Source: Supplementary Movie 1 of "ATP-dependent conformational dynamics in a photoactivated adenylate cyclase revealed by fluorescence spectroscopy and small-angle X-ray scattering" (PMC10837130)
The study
The authors use biophysical methods on purified protein in solution to study how ATP interacts with OaPAC, a blue-light-activated enzyme from the cyanobacterium Oscillatoria acuminata that makes cAMP from ATP. As part of this they use mass photometry, in which single molecules arriving at a glass coverslip are recorded and each binding event is converted to a molecular mass by calibration with proteins of known mass.

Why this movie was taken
It is the buffer recording; a companion movie shows the OaPAC sample (about 100 nM). No cells and no fluorescent marker. The drop sits on a clean coverslip, with autofocus holding the focus at the glass. Protein buffer: 50 mM Tris pH 8.0, 150 mM NaCl, 2 mM MgCl2. One greyscale panel, no printed labels, clock or scale bar. The methods give 1 kHz recording, 0.95 ms exposure and 5994 frames in 60 s; this file has 451 frames, and how they map to real time is not stated. Pixel size is not given.

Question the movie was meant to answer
What, if anything, is detected at the coverslip surface with buffer, for comparison with the protein sample?

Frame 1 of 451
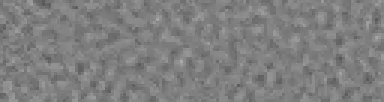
The drop holds only Tris, NaCl and MgCl2 over bare glass, so the system is the surface OaPAC meets in the companion movie, with the enzyme left out. From other work, OaPAC is a homodimer of roughly 80 kDa (PMC10634658): each chain has a flavin-binding BLUF domain that senses blue light and a cyclase domain, and the paired cyclase domains turn ATP into cAMP. In mass photometry, a protein that sticks to the glass scatters light, which interferes with light reflected at the glass-water interface. After the static background is removed, a landing normally appears as a compact, round dark spot whose contrast scales with mass. Buffer ions and Tris are far too small to register; the usual lower limit is a few tens of kDa.

The recording asks whether contaminants in the buffer or on the glass produce landings that could be mistaken for OaPAC monomers or dimers. At this first moment the surface shows no clear binding event: light and dark grains of similar size and weak contrast fill the field, and none stands out as a round spot. This is probably photon noise plus residual glass roughness, coarsened into blocks by video compression, which could hide a faint, small particle. One frame cannot exclude rare landings. A real one should be compact and clearly stronger than the grain; lasting a few frames is not enough, because averaging makes the grain last too.

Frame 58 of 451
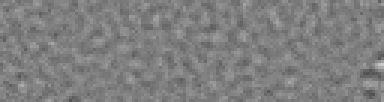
Most of the glass still receives no particle that can be told from background, as expected for salt and Tris alone, but something is touching it at two places. At the field margin a compact dark spot at frames 28–31 turns bright in the same place at 34–38 and is gone by about 40. Dark means scattering gained and bright means scattering lost, so a contaminant probably attached briefly and let go. Activity returns there at 50, with dark beside bright, and by 58 stacked dark and bright bands reach farther into the field. A stably bound protein would give one dark spot that fades as it joins the subtracted background; in other work, particles that unbind or roll along the glass spoil that pattern (PMC12875028). A loosely held contaminant fits best, but the field edge cuts the signal, so no mass can be assigned.

A second, weaker event lies left of mid-field, in the upper part, at 41–45: a dark and a bright spot about one spot width apart. It modestly exceeds the grain and could be another contaminant shifting its position. OaPAC was not added, so neither is enzyme binding.

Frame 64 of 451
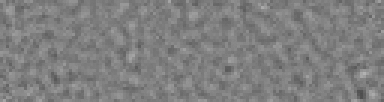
The glass remains free of clear, isolated particle landings, but the scatterer at the field margin is still changing. Its stacked bands at frames 58–59 break up, and by frame 61 a bright patch sits farther into the field with dark areas beside it. Below, a dark spot deepens through frames 62–63 and weakens by 64. In ratiometric mass photometry, scattering that newly arrives reads dark and scattering that is lost reads bright, so this looks like a loosely held contaminant shifting or rearranging on the glass. Overlapping interference rings could give similar pairs. Drift past a fixed defect is less likely, because the grain elsewhere does not strengthen as it should if the whole glass moved.

Near mid-field, a small dark spot keeps its place from frames 62 to 64, but it is barely stronger than its surroundings. Ordinary grains here also last about four frames, probably because successive images share averaged data. That spot is at most a candidate landing, and without added OaPAC it would be a contaminant.

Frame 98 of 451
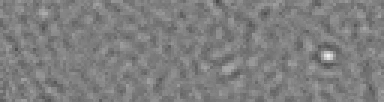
One scatterer probably touches the glass, steps along it and lets go, although the drop contains only buffer. At the field margin, the site that was dark at 62–63 is bright by 68, with a strong dark spot about one spot width away: loss beside gain, as a step would give. The new site then brightens, most strongly at 76–79, and little is left by 81. Farther into the field, weaker dark spots appear at 84 and 87. At 92 a strong dark spot lies just beyond the second of these while that one brightens, and by 98 the strong spot is bright with a dark ring. Grain elsewhere keeps its usual strength, so drift of the whole glass is an unlikely cause.

Each well-followed site goes from dark to bright in about 6–8 frames. That is close to the averaging window implied by the grain's own persistence, so the contact could be shorter and its lifetime cannot be read. The link across 79–84, where the position jumps several spot widths, is a guess; two particles, or motion along the optical axis, remain possible.

The mid-field candidate site is bright at 81–83, dark at 90–92 and bright at 97–100, so a single stable landing is unlikely; repeated weak attachment or a feature of the glass fits better.

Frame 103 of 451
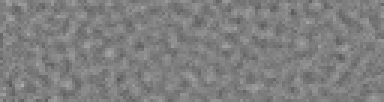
The glass has returned to its quiet buffer state, and the strong scatterer seen at frame 98 has probably left it. The bright spot stays in place while weakening from 98 to 100, is faint at 101 and lost in the background by 102. No comparably strong dark spot appears nearby, so the particle probably escaped into solution rather than stepping to a new site. The fade need not mean slow detachment: in ratiometric analysis even an instantaneous release ramps away as it passes out of the averaged images.

The mid-field bright mark and a dark spot at the field edge also fade by about 102. The mid-field mark was dark and then bright nearly in step with the strong scatterer, which could mean a shared disturbance of stage or focus. Against that, the grain over the rest of the glass did not strengthen, so chance timing is as fair a reading. At 103 nothing stands out as a landing: what the buffer gives is transient contact, not steady protein-like binding.

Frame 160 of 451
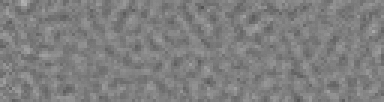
The buffer-covered glass stays mostly quiet, with no round dark spot that clearly stands out as a protein-like landing. The most active place is the mid-field site already noted. It turns dark at 105–108, though weakly, and at 139–144 a compact bright spot appears there with a dark flank. Nothing comparable occurs elsewhere, but even the 141 spot only reaches the strength that noise alone can produce. One place that gains and loses scattering several times could be a sticky spot meeting contaminants, or a glass feature exposed by small movements; the signal does not separate these.

The bright spot beneath a partial arc at 151 and the dark-bright pair near it at 160 are no stronger than ordinary grain, so they do not show a particle leaving or shifting. The bright mark at 160 is cut off by the field edge and cannot be judged. Faint oblique ripples at 141 and 160 are probably chance alignment of grains or residual glass texture. Salt and Tris alone are thus adding little that can be detected.

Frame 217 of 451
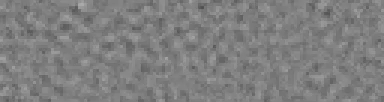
The buffer-covered glass shows no clear binding or release in this interval. The bright spot at the field edge and the dark-bright pair at frame 160 are both gone by 169. Neither leaves a lasting mark, though a stably bound particle would also fade once it joined the subtracted background. Light and dark grains then change place between views, and the busiest area, just right of mid-field, has striped contrast at 169 and 189 but only scattered grains at 198 and 207. This is probably noise with some residual glass texture or interference, not attachment.

At 217 a bright spot near the upper edge and a dark one near the opposite end barely exceed these grains, so I would not call either a particle. The strongest dark mark, near the upper edge at 215, is also no stronger than noise can be. Tris and salt alone are thus giving no steady supply of protein-like landings.

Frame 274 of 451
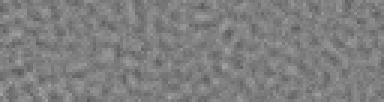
The buffer-covered glass still gains no lasting or clearly protein-like particle. The familiar mid-field site turns dark at 225–228 and bright at 235–238, with a dark edge below, and little remains by 245. Dark then bright is the order expected if a contaminant attached and soon let go. However, it is also what averaged noise does here, since a grain tends to reverse about seven frames later, and both signals lie within the range of noise. That the same place was active before favours a recurrent feature of the glass over a new arrival, but does not establish it.

A second bright spot with a dark flank appears toward the margin, in the upper field, at 238–240. It is slightly stronger, yet still at the limit of noise. Faint bright spots at 227, a dark one at 258 and those at 274 are close to background. The curved, oblique stripes strengthening near mid-field at 265 are too extended for one bound molecule and are probably aligned grain or glass texture. Without OaPAC, the surface therefore still offers at most rare, weak candidates.

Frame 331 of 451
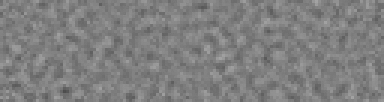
The buffer-covered glass collects no lasting particle that can be identified, but a contaminant may have stepped across it and let go. Near the field margin at 291–295 a compact bright spot sits beside a dark one about one and a half spot widths away. The dark site then turns bright itself at 298–301, and little is left by 303. Loss beside gain, then loss at the new site, is the order seen in the strong early episode, though much weaker here. The bright spot at 293 slightly exceeds what noise gives and its partners do not, so the step is probable rather than certain. The first site was weakly dark at 276–281, but only at grain level, so its earlier arrival is unproven.

Two compact dark spots follow nearer that same margin, one at 324–326 and another at 327–330 that still shows faintly at 331. Their contrast has the sign of arriving contaminants, at the limit of noise. The ring-like mark in the lower field at 282–284 is no stronger than ordinary grain. Salt and Tris thus still give sporadic, weak signals, not steady protein-like binding.

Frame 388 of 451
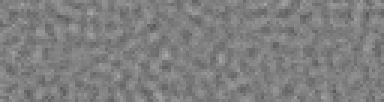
Something on the buffer-covered glass shifts its position, the clearest event since the early episode. Near mid-field a dark spot and a bright spot, one spot width apart, rise together from 353, peak at 356 and fade by about 361; the lone dark spot at 359 is what remains. Scattering gained beside an equal amount lost fits a contaminant already on the glass taking one short step. The bright site shows no arrival just before and the dark site no release just after, so the particle probably stayed and faded into the subtracted background. The peak contrast is about 60% of the strongest early signal and clearly above noise. The step is comparable to those seen then, but it need not be the same kind of particle.

Earlier, near the field margin, a compact bright spot at 336–341 lies where a dark one appeared at about 325. Its strength is just above noise, and the gap is longer than averaging alone would impose, so a contaminant that attached and left some 13 frames later is plausible. The small bright spot at 350 and the bright-over-dark pair at 388 remain at grain level.

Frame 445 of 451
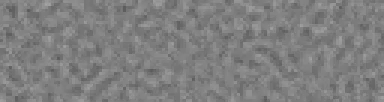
Near the end of the recording, the buffer-covered glass still gains no particle that looks convincingly like protein. The best candidate is a compact dark spot left of mid-field at 411–415. It has the sign and shape of an arrival and shows no clear release afterwards, as a particle that stayed would not, but it is only as strong as noise can be. The bright-over-dark pair at frame 388 is gone by 397. Dark spots left of mid-field at 397 and right of mid-field at 435, and a dark spot beside a bright mark at the field edge at 417, are weaker or cut off.

Curved or oblique stripes right of mid-field at 407, near mid-field at 417 and at two sites at 445 lack a compact core and keep changing place. They are probably chance alignments of grain, held for a few frames by shared averaged data, rather than bound molecules.

Salt and Tris thus give a low background: one strong episode at frames 28–101, one short step near 356 and a few weaker candidates. Because a bound particle fades into the subtracted background, this supports few detectable arrivals or departures, not a bare surface. A cluster of round dark landings in the OaPAC recording would therefore be hard to blame on buffer alone.

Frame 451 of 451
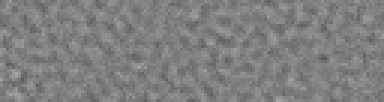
The buffer-covered glass ends the recording without a convincing landing, as expected when only salt and Tris are present. The two striped patches at frame 445 fade almost in place, the one right of mid-field by about 447 and the other by about 448–449, as chance grain alignments should when the averaged data move on. A tiny dark point right of mid-field holds its site from 446 to 450 and is almost lost at 451, so brief persistence again does not identify a bound molecule.

A small dark spot farther right is visible at 450 and 451, close to where the strong early scatterer left the glass. Its contrast has the sign of an arriving contaminant, but it is no stronger than ordinary grain, lacks a clear ring, and the movie stops before its fate is known. A renewed contact at that place would be a guess. Nothing in these last frames changes the low buffer background against which OaPAC landings can be judged.

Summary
Mass photometry detects a protein when it sticks to glass: its scattered light interferes with light reflected at the glass-water interface. A landing reads as a round dark spot and a departure as a bright one. OaPAC is absent here, and Tris, NaCl and MgCl2 are too small to register, so only contaminants, glass features or noise can give signals.

The surface was mostly quiet, with shifting grain from frame 1 to frame 451. The one strong episode ran near the field margin at 28–101. Sites there turned dark and then bright, the bright partner repeatedly falling on the previous dark site, until the last spot, dark at 92 and bright at 98, was lost by 102. This is probably a loosely held contaminant stepping and leaving; the grain elsewhere did not strengthen, which argues against drift of the glass. A dark-bright pair one spot width apart at 353–360 is the clearest later event. Signals at 41–45, 293–300 and 338 are weaker; those at 141, 239, 328 and 413 are within what noise can produce. Frame numbers cannot be converted securely to seconds.

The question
Buffer gave a few transient signals and no steady supply of round dark landings. The companion OaPAC movie differs sharply. Counting spots beyond five times each movie's own noise, away from the field edges, gives 12 dark and 12 bright here against 251 dark and 34 bright with OaPAC. Outside frames 25–104 the dark counts are 3 and 209. Such dark spots are present in 9% of frames here and 78% there. The excess of dark over bright with OaPAC fits net binding to the glass, so most of its landings cannot be blamed on buffer, though the count cannot say that each is OaPAC. These are spots above a threshold, not calibrated events: compression may hide small particles, no mass can be assigned, and bound particles fade into the subtracted background.

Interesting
1. The marginal scatterer seems to step: 62–63 to 68, then, farther in, 87 to 92, with release by 98. Confidence is moderate for a mobile particle, low that one particle made the whole path, because its position jumps at 79–84. Sites reverse in 6–8 frames, close to the averaging window implied by the grain, so contact time is unresolved. Track it in the raw frames with shorter averaging. Rolling and unbinding are known to distort masses in other work (PMC12875028), so check whether OaPAC does the same.

2. The pair at 353–360 shows equal gain and loss one spot width apart, with no arrival just before or release just after. A contaminant already on the glass may have shifted once and stayed. Confidence is moderate that it is not noise, low on its identity. Compare filtered buffer and fresh coverslips.

3. One mid-field site changed sign repeatedly at 81–108 and again, more weakly except at 141, at 227, 236 and 298. Over the recording it is the most variable place away from the strong episode, and the same position in the companion movie is ordinary, so a fixed fault of the optics is unlikely. A sticky spot or a glass feature remains possible; confidence is low. Align the raw images, check the focus log and re-image the site after washing.

